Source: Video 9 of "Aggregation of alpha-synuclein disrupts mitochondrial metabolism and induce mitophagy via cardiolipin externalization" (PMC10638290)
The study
The authors use a light-induced protein aggregation system (LIPA), in which the plant photoreceptor CRYolig2, fused to mCherry and alpha-synuclein, clusters under blue light. They use it to control alpha-synuclein aggregation and examine mitochondria in cell lines, human dopaminergic neurons and mouse midbrain.

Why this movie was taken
It belongs to a live-imaging series comparing LIPA-alpha-syn with a control lacking alpha-synuclein (LIPA-Empty) after different stimulation times. Here, living HEK cells stably expressing LIPA-alpha-syn had been stimulated with blue light for 12 h (label: LIPA-a-syn (12h)). Red is mCherry in the LIPA-alpha-syn protein, either spread through the cell or in aggregates; green is mitoGFP, which marks mitochondria. Single panel, confocal; white arrows were added by the authors. The printed clock runs from 0 to 95 sec over 96 frames; the paper states 5 min of imaging at about 2 s intervals, so the true timing is uncertain. Scale bar 10 µm.

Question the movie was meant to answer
How are the red aggregates and the green mitochondria positioned relative to each other, and does this change over time?

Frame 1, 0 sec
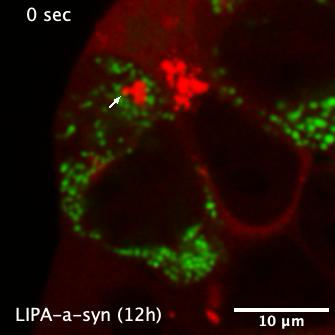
These HEK cells carry alpha-synuclein fused to mCherry and CRYolig2, which oligomerises under blue light, so illumination turns a mostly soluble protein into aggregates on demand. Healthy mitochondria are usually mobile tubules that fuse, divide and travel along microtubules; alpha-synuclein is known to bind lipid membranes, including mitochondrial ones. The movie asks whether aggregates already formed stay beside mitochondria, engage them briefly or ignore them.

After 12 h of stimulation, mCherry-alpha-synuclein is condensed into a compact inclusion about 2.5 µm across and a larger, lobed one about 5 µm across, which looks like smaller clusters joined together. They sit in different cells: a sharp border separates the compact inclusion's cell from a neighbour with about twice as much diffuse mCherry, which holds the larger inclusion and shows almost no mitoGFP. The larger inclusion's lack of visible neighbours therefore says nothing about its mitochondria, which are probably unlabelled. Diffuse mCherry persists around the dark nuclei, so conversion is incomplete. Mitochondria border the compact inclusion on several sides, and at the arrow a knob of it abuts mitoGFP signal. Many others in the same cell lie well away, packed beside the nucleus, so association is local. Most appear as dots or short rods, which may mean fragmentation, but one optical section also cuts tubules into dots. A single plane cannot separate true contact from crowding; shared movement over time would be stronger evidence.

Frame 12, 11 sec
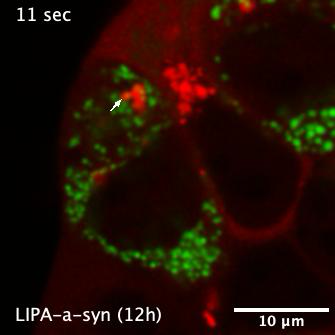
The smaller alpha-synuclein inclusion keeps its mitochondrial neighbours over these seconds, while the mitochondria themselves shift around it. It retains its body-and-knob shape, as expected of a large cross-linked assembly that is too bulky to diffuse far. MitoGFP overlaps the knob at the arrow within a few seconds, then also the upper part of the body by 9 to 11 s. A mitochondrion may be sliding over or pressing into the aggregate, perhaps held by alpha-synuclein's membrane affinity. However, the body's mCherry also dims and the section seems to drift, which could simply unmask a mitochondrion above or below it.

Mitochondria on the nuclear side of the inclusion rearrange into more separate dots, whereas those on its opposite flanks largely remain. The larger inclusion now resolves into smaller grains, supporting the idea of joined clusters; a focus change explains this better than break-up. An aggregate with overlapping mitoGFP enters at the field's edge, probably through the same drift, so the pairing is not unique to the arrowed site.

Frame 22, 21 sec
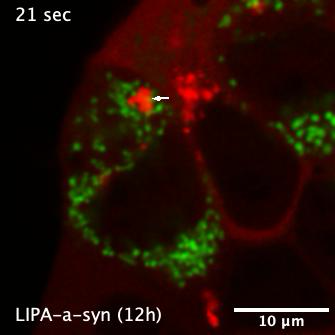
The smaller alpha-synuclein inclusion keeps its mitochondrial collar, but the site of closest contact changes. MitoGFP overlap leaves the knob and upper body, where mCherry looks solid again, and from about 16 s appears along the opposite flank, now arrowed. On the knob side, mitochondria gather into a denser, partly continuous cuff. Individual contacts therefore seem to last seconds while the group persists, as expected if many weak membrane interactions, or simple crowding, hold mitochondria there. A slightly different optical plane could also switch which overlap is visible, since mitochondria beside the distant nucleus change pattern too.

The inclusion shifts by about 0.8 µm, and the larger inclusion in the neighbouring cell shifts by a similar amount in the same direction, as does the border between the two cells, by somewhat less. The far rim of the neighbour's nucleus barely moves. Both cells are probably deforming or sliding together here, so shared displacement is weak evidence for tethering.

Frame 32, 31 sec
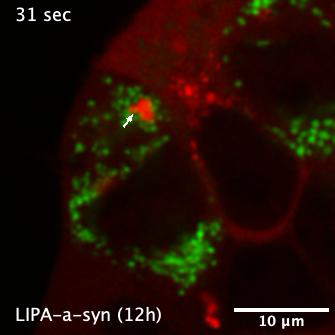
The smaller alpha-synuclein inclusion remains encircled by mitochondria, but its close contacts turn over again. The overlap on its far flank fades, a streak of mitoGFP briefly touches its lower side at about 26 s, and from 27 s the arrow marks mitochondria in the notch beside the knob. These abut rather than clearly overlap a now mostly bright mCherry body, consistent with apposition more than engulfment.

The knob vanishes at about 26 s and returns by 31 s, so my earlier description of a constant shape was too firm. Tilting or a shift in focus explains this better than disassembly and rapid regrowth. The larger inclusion also fades into scattered grains, probably leaving the focal plane. The smaller inclusion has now moved about 2 µm since the start, and its collar, the mCherry patch at the nuclear margin and the border with the neighbouring cell have moved about 1.7 µm the same way, again suggesting bulk movement of this part of the cell. Near the nucleus, mitochondrial dots give way to an elongated row, possibly a tubule, which weakens the case for widespread fragmentation.

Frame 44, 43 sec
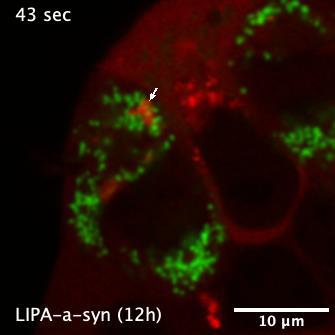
The smaller alpha-synuclein inclusion and its mitochondria now look interlocked. Its compact mCherry body thins into a branched, Y-like profile from about 37 s, its bright area falling from roughly 4 to 1 µm² by 43 s, and mitoGFP appears between the branches and along its upper edge, now arrowed. By 41 to 43 s mitochondria fill the notch below the knob and overlap much of the body. This weakens my earlier preference for apposition over engulfment: mitochondria may be lodged in clefts of a lobed aggregate, probably helped by membrane binding. Electron microscopy of such inclusions in HEK cells at 12 h found mitochondria both ringing them and, misshapen, inside them [PMC8936469].

Disassembly within seconds is unlikely, and another aggregate at the field's lower edge stays bright, arguing against general bleaching. Distant mitochondrial clusters change pattern too, so the section may simply have reached the inclusion's irregular margin, where signals above and below blend.

An elongated mCherry patch at the nuclear margin keeps mitochondria beside it throughout, a second lasting pairing. The mitochondrial row along the nucleus is continuous for about 5 µm at 37 s, ending in a curved tip. It then looks more beaded but still holds stretches of 3 to 4 µm at 41 to 43 s, so tubules persist here and some breaks may only be parts leaving the plane.

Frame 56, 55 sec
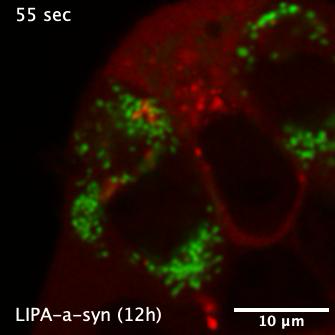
The smaller alpha-synuclein inclusion ends this interval embedded in mitochondria on nearly every side. At 47 s its mCherry body is compact, with mitoGFP overlapping the arrowed upper end and little along the flank facing the mCherry-rich cytoplasm. From 49 s the body thins, and by 53 to 55 s mitochondria line that flank too and sit between mCherry branches. This branched profile resembles the one at 37 s, so a lasting lobed aggregate sampled at different depths is likelier than repeated break-up and reassembly. Mitochondria lodged among its lobes would fit, perhaps held by membrane affinity, although blending of signals within the optical section could still mimic this.

The mCherry patch at the nuclear margin also keeps its mitochondria, while the row beyond it blurs, probably leaving focus. Equally dense mitochondria at the opposite nuclear margin have little aggregated mCherry among them in this plane, so perinuclear crowding alone can produce tight clusters and close neighbours.

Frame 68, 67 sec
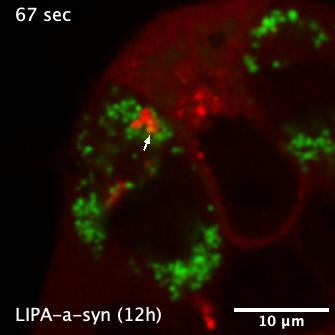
The smaller alpha-synuclein inclusion returns to a solid, three-lobed profile by 57 s and holds it to 67 s, supporting a lasting lobed aggregate over repeated disassembly. Its area and brightness regain what they were in the first half-minute. Mitochondria sit in the notch between its two lower lobes and cuff most of its border. A thin layer of them still separates it from the mCherry-rich neighbouring cell until about 66 s, dimmer than at 55 s. From about 61 s mitoGFP overlaps the tip of one lower lobe, and this contact, arrowed from 63 s, persists for several seconds. A mitochondrion may be held there by membrane affinity, or be trapped by crowding; axial blending remains possible.

The elongated mCherry patch at the nuclear margin keeps mitoGFP dots at its upper end as both shift slightly, so this pairing now spans much of the movie. A fainter patch between it and the inclusion peaks at 57 to 59 s, then shrinks to dim specks beside mitoGFP, more likely leaving the plane than dissolving.

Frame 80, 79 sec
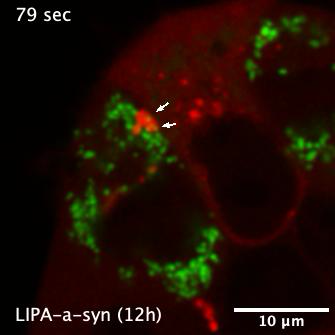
The smaller alpha-synuclein inclusion loses mitochondria from one whole side. The layer that separated it from the mCherry-rich neighbouring cell thins at about 69 s and is gone by 72 s, so the inclusion now faces its own cell's border directly while the collar stays complete on its other sides. Mitochondria may have moved round it, or the inclusion may be pressed toward the border as this part of the cell shifts; a change of plane could contribute. Faint overlap on the bared flank, arrowed from 71 s, weakens at 73 s and is seen again at 77 to 79 s. Without a mitochondrion outside that flank, this may be one lodged between lobes or signal from just above or below. MitoGFP overlap at the lower lobe tip lasts to about 69 s, fades by 73 s and recurs by 77 s. The mCherry body stays solid and lobed throughout, and mitochondria extend from its lower side toward the nucleus as a denser band, so crowding there could sustain the pairing without tethering.

The faint mCherry patch between inclusion and nucleus brightens again from 69 s, with mitoGFP still overlapping it, supporting loss of focus earlier over dissolution. The elongated patch dims but keeps mitochondria at its upper end. At the field's lower edge, a beaded aggregate now nearly reaches a perinuclear mitochondrial cluster, but it probably lies in the next cell, so this closeness need not be contact.

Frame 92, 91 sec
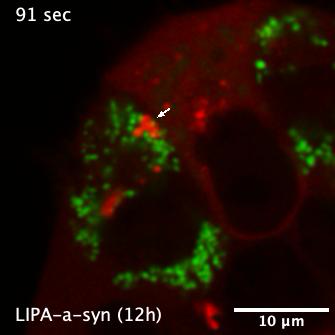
The smaller alpha-synuclein inclusion keeps its three-lobed body, and its collar stays open toward the neighbouring cell, while close contacts again change. MitoGFP overlap at the lower arrowed lobe is strongest at about 84 to 88 s and then weakens without disappearing, and faint signal on the upper flank persists to 91 s. From about 83 s a mitochondrion on the opposite side also overlaps the top of the upper lobe, so a new contact forms as another fades. The mitochondrial band toward the nucleus remains against the lower lobes, so the neighbourhood again outlasts single contacts, whether through weak membrane binding or crowding.

The elongated patch at the nuclear margin brightens strongly from about 85 s and by 91 s exceeds its earlier peaks. Blue light used to excite GFP could drive CRYolig2 clustering there, but the nearby inclusion does not brighten with it, so the patch coming fully into focus is likelier. MitoGFP lies along it from 83 to 87 s, then mainly at its upper end. The small patch nearer the inclusion loses most of its overlap, although the mitochondrial band still ends beside it. The lower-edge aggregate and the perinuclear mitochondrial cluster separate again, giving no evidence of attachment.

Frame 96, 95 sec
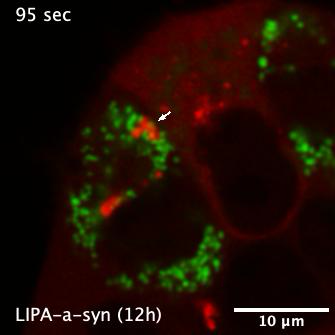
The alpha-synuclein aggregates end the movie with mitochondria still beside them, while the details of contact keep changing. The smaller inclusion remains lobed, with mitochondria on every side except the one facing the neighbouring cell, and mitoGFP again overlaps its middle by 94 to 95 s. The mitochondrial band below it narrows into a column that meets the small mCherry patch at the nuclear margin by 94 s. Along the elongated patch, now at its brightest, mitoGFP lines the upper, nucleus-facing side and one dot stays at its tip, a contact steadier than those on the inclusion.

Across the movie, aggregates keep a mitochondrial neighbourhood while most individual contacts turn over. The inclusion has moved about 4 µm and its collar about 3.6 µm the same way, but the border with the neighbouring cell has moved about 3 µm too, so most of this shared motion belongs to the cell and does not show tethering. Weak, multiple membrane interactions could explain the pairing, as could crowding in the cytoplasm beside the nucleus. Mitochondria at the opposite nuclear margin also form dense clusters without aggregates, so separating these explanations needs the LIPA-Empty control and motion measured relative to the cell.

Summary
Blue light clusters CRYolig2, driving alpha-synuclein from a soluble pool into aggregates. By 12 h one cell contains a compact inclusion and patches at its nuclear margin, and a neighbour a larger grainy one, with diffuse mCherry remaining. The printed clock advances one unit per frame, whereas other movies in the series print 2.5 s per frame, so it probably understates durations.

Mitochondria stay beside the compact inclusion throughout, but their contacts turn over. They abut its knob at 0 s, overlap its opposite flank at 21 s and appear lodged between thin branches at 55 s. Between 66 and 72 s they vanish from the side facing the neighbouring cell and do not return, while the other sides stay lined to 95 s. The profile shrinks from about 4 µm² to below 1 µm² at 50 to 54 s and recovers by 57 s, suggesting one lobed aggregate sampled at different depths. Disassembly is unlikely, since most cells still held such inclusions 48 h after the light was switched off [PMC8936469]. An elongated patch at the nuclear margin keeps mitochondria at its tip and is brightest late. Weak membrane binding or crowding could both maintain these neighbourhoods.

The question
The movie answers partly. In the labelled cell, aggregates lie next to mitochondria and partly overlap them. Proximity lasts the whole movie, while exact contact sites change over several frames. Electron microscopy supports real closeness: such inclusions are ringed by mitochondria and contain misshapen ones [PMC8936469]. The larger inclusion is no counterexample, because its cell shows almost no mitoGFP. Many mitochondria lie away from visible aggregates. Because focus and position drift, single-plane overlap cannot establish binding, engulfment or true contact lifetimes. Alpha-synuclein is not proven to be the cause: the 12 h LIPA-Empty movie shows no comparable inclusion among mitochondria, but at 24 h a small LIPA-Empty inclusion also sits within dense mitochondria and partly overlaps them. These are single fields.

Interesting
1. The inclusion moves about 4 µm, its collar 3.6 µm and the nearby cell border 3 µm, while the far rim of the neighbour's nucleus and the lower-edge aggregate move about 0.4 µm. Such a gradient fits local cell deformation or tilting better than stage drift, and means shared motion does not show tethering. Volumetric imaging with nuclear and membrane markers, then subtraction of local cell motion, would test this.

2. Neighbouring cells differ sharply: the one with about twice the diffuse mCherry lacks mitoGFP. Different expression is likeliest. Its diffuse mCherry falls by nearly half after 21 s while that in the inclusion's cell hardly changes. General bleaching does not explain this; a changing plane is more likely, recruitment into aggregates possible. An independent mitochondrial stain and whole-cell volumes would separate these.

3. Mitochondria look mostly punctate even far from aggregates. This could mean cell-wide fragmentation, or tubules cut by the section. Dots and short rods also appear in the unstimulated and LIPA-Empty movies, and a 5 µm row appears here beside the nucleus, so my confidence in fragmentation is low. Three-dimensional morphology in matched cells, with and without DRP1 inhibition, would test it.

